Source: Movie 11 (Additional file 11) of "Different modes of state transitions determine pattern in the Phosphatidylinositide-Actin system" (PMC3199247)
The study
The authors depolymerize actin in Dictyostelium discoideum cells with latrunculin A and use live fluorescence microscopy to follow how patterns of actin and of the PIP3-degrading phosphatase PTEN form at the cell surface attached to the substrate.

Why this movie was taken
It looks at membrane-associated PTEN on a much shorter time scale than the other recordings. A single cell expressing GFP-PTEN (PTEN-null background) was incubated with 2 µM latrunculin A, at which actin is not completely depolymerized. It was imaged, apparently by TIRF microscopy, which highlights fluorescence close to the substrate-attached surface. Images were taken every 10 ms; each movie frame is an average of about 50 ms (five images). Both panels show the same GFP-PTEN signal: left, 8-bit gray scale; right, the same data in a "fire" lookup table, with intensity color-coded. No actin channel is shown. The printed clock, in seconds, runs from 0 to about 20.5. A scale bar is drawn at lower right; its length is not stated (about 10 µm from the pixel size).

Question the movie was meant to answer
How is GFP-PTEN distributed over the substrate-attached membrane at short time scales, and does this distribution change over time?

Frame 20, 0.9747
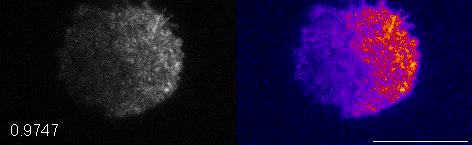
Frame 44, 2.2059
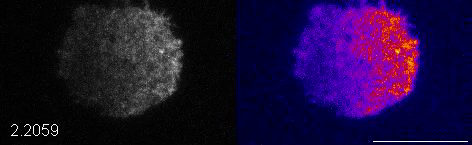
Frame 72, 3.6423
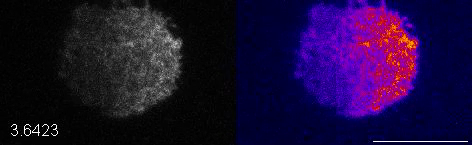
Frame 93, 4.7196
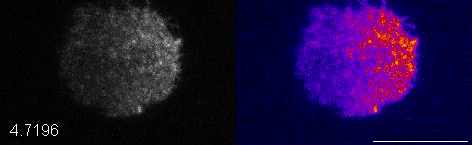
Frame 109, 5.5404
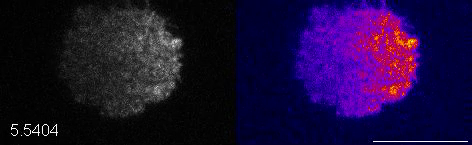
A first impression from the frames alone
An isolated PTEN patch forms, holds its place for somewhat under a second, then disperses. Seen: a compact patch separate from the main rich area stands out in frames 69 and 72 at nearly the same place and is no longer distinct by frame 80. Inference: a brief local rise in PTEN binding, perhaps a small excitable fluctuation in which PTEN lowers PIP3 and so favours more PTEN binding but fails to spread. Its place on the boundary is suggestive, since positive feedback would be closest to threshold there. A docked vesicle, local close contact or correlated noise could look similar.

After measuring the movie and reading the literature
A PTEN patch that lasts two-thirds of a second
A half-micrometre bright spot of the enzyme PTEN really appears and vanishes within about 0.7 s in this one cell, as one of many such brief spots, but nothing measured singles it out as a failed self-amplifying event at the PTEN boundary, and its cause is untested.

No available file can test the cause: there is no membrane marker, PIP3 sensor, fixed cell or second fast recording, and this is one cell. What follows about mechanism is inference.

The patch itself is real. At x~129, y~44 the signal jumps at frames 62-63, stays about 1.5-1.7 times its surroundings to frame 75 and is gone by frame 80. It is about 0.5 um across and nearly stationary. Both panels show the same time course (r=0.98). No codec-grid signature appears. Most tellingly, surrogates with the movie's own space-time spectrum but random phases yield no deep-interior event of 10 frames or more in 0 of 6 runs, whereas the movie has 10 of 86 and this patch, at 14 frames, is one of 2 of 86. The surrogates' covariance was 10-15% low, a minor weakness. The start given by the first reader (frame 55) is too early.

It belongs to a population: 209 brief bright events, in which it ranks 12th by duration. The proposed excitable event near threshold at the boundary predicts extra fluctuation there. None is seen in the whole movie or in any of three thirds, and sixty aligned events show no clear refractory dip. PIP3 is unseen, so the idea is disfavoured rather than excluded (about 8%).

Two physical causes remain close. Membrane folds or trapped filopodia (about 40%) would multiply local signal: over the movie, covariance scales as mean^2.04, where synthetic controls give 1.00 and 2.01. But the exponent drifts from 2.7 to 1.5 between thirds, and a linear law with unbound background ties in the first third and wins in the last. The same detector finds only 8 dark events against 209 bright, which contradicts my earlier near-symmetry reading and counts against simple contact or illumination changes; it suits folds, binding domains or aggregates. One strand beside the patch exceeds 99.7% of random sites, but a second does not exceed chance. PTEN-binding domains, the authors' scaffold idea, get about 33%.

The paper already reports rapidly changing PTEN clusters in this recording, with Fig. 9 kymograph and a persistence of about 50 ms. Its model figure assigns PTEN spread to gradients from a border, not patches. All that is left is a duration: a few clusters in one cell outlast the stated value about tenfold. Filopodial topology imitating microdomains is known in worm zygotes (PMC6679585), and a membrane marker is the accepted remedy (PMC11217499). Movies 10 and 4 are too slow to repeat the test, and the two-colour check in Movie 10 is inconclusive. Deciding experiment: GFP-PTEN with a uniform membrane dye at 10 ms.

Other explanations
(1) Transient PTEN-binding domain or scaffold (source paper's proposal): about 33%. For: discrete, bright-only events (209 v 8); published bound-state diffusion is slow (0.01-0.08 um2/s; PMC6203803), so a spot could hold shape. Against: homogeneous single-PTEN trajectories in wild type (PMC4161299); mean-squared scaling over the movie is not specific to it. Untested: membrane marker. (2) Failed excitable PTEN-PIP3 event near threshold (first reader): about 8%. For: discrete, bright-only, abrupt onset, mid-gradient position. Against: no mid-level peak of relative fluctuation in the whole movie or any of 3 thirds; events >=10 frames rise with PTEN level, 1.3 to 12.6 per 1000 px, instead of peaking mid-gradient (edge motion may inflate the rich zone). After 60 aligned events signal is 0.98-1.00 at +10 to +14 frames and 0.93 at +20, like 0.94 at -20, so no clear refractory dip. Not excluded, because PIP3 is unseen. (3) Docked vesicle or GFP-PTEN aggregate: about 10%. For: near-diffraction size, abrupt onset and loss, bright-only. Against: changing elongated shape, no tracked arrival or exit. (4) Close contact or uneven TIRF illumination without extra membrane: about 6%. For: multiplicative scaling. Against: dark counterparts nearly absent in the same detector. (5) Correlated camera or codec noise: about 3%; controls in checks.

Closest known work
Nearest: PMC3199247 (source; passages and Figs 7-10 opened). Same movie, same class of PTEN cluster; what is left is a duration: one patch at ~0.72 s (2 of 86 deep events >=14 frames) against 'in the order of 50 ms'. PMC3542079 (opened, passages): three PTEN membrane states by single-molecule tracking; no patches in passages read. PMC6203803 (opened, passages): PTEN/PIP3 mutual inhibition and bistability, slow bound states; no sub-second patches in passages read. PMC4161299 (opened, passages): PTEN hopping; homogeneous trajectories in wild type. PMC6679585 (opened, passages): apparent microdomains in C. elegans zygotes explained by filopodial topology; other organism and proteins. PMC11217499 (opened, passages): topography mimics clustering; a membrane marker separates them. PMC7048775 (abstract only, not opened): in vitro positive feedback of PTEN via PIP2.

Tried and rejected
Withdrawn after re-checking: my statement that dark spots are a comparable counterpart of bright ones (kinetics are similar among the 60 strongest, a check, but counts are 8 v 209), and the later strand (23.5% of random sites equal it). Also rejected: edge-uncorrected contrast ranking, dominated by the rim; fire-panel RGB sum, not monotonic, replaced by lookup-table decoding; local depletion around this patch (rings 55.9-58.8 v about 60-62), not supported over 60 events (0.988-0.991, SEM 0.005-0.007, v 0.992-0.995 in random-time controls). Linear-plus-background scaling (17 counts unbound) fits the whole movie worse (0.175 v 0.078) but ties in the first third and wins in the last, so not excluded. Movie 10 two-colour test inconclusive.

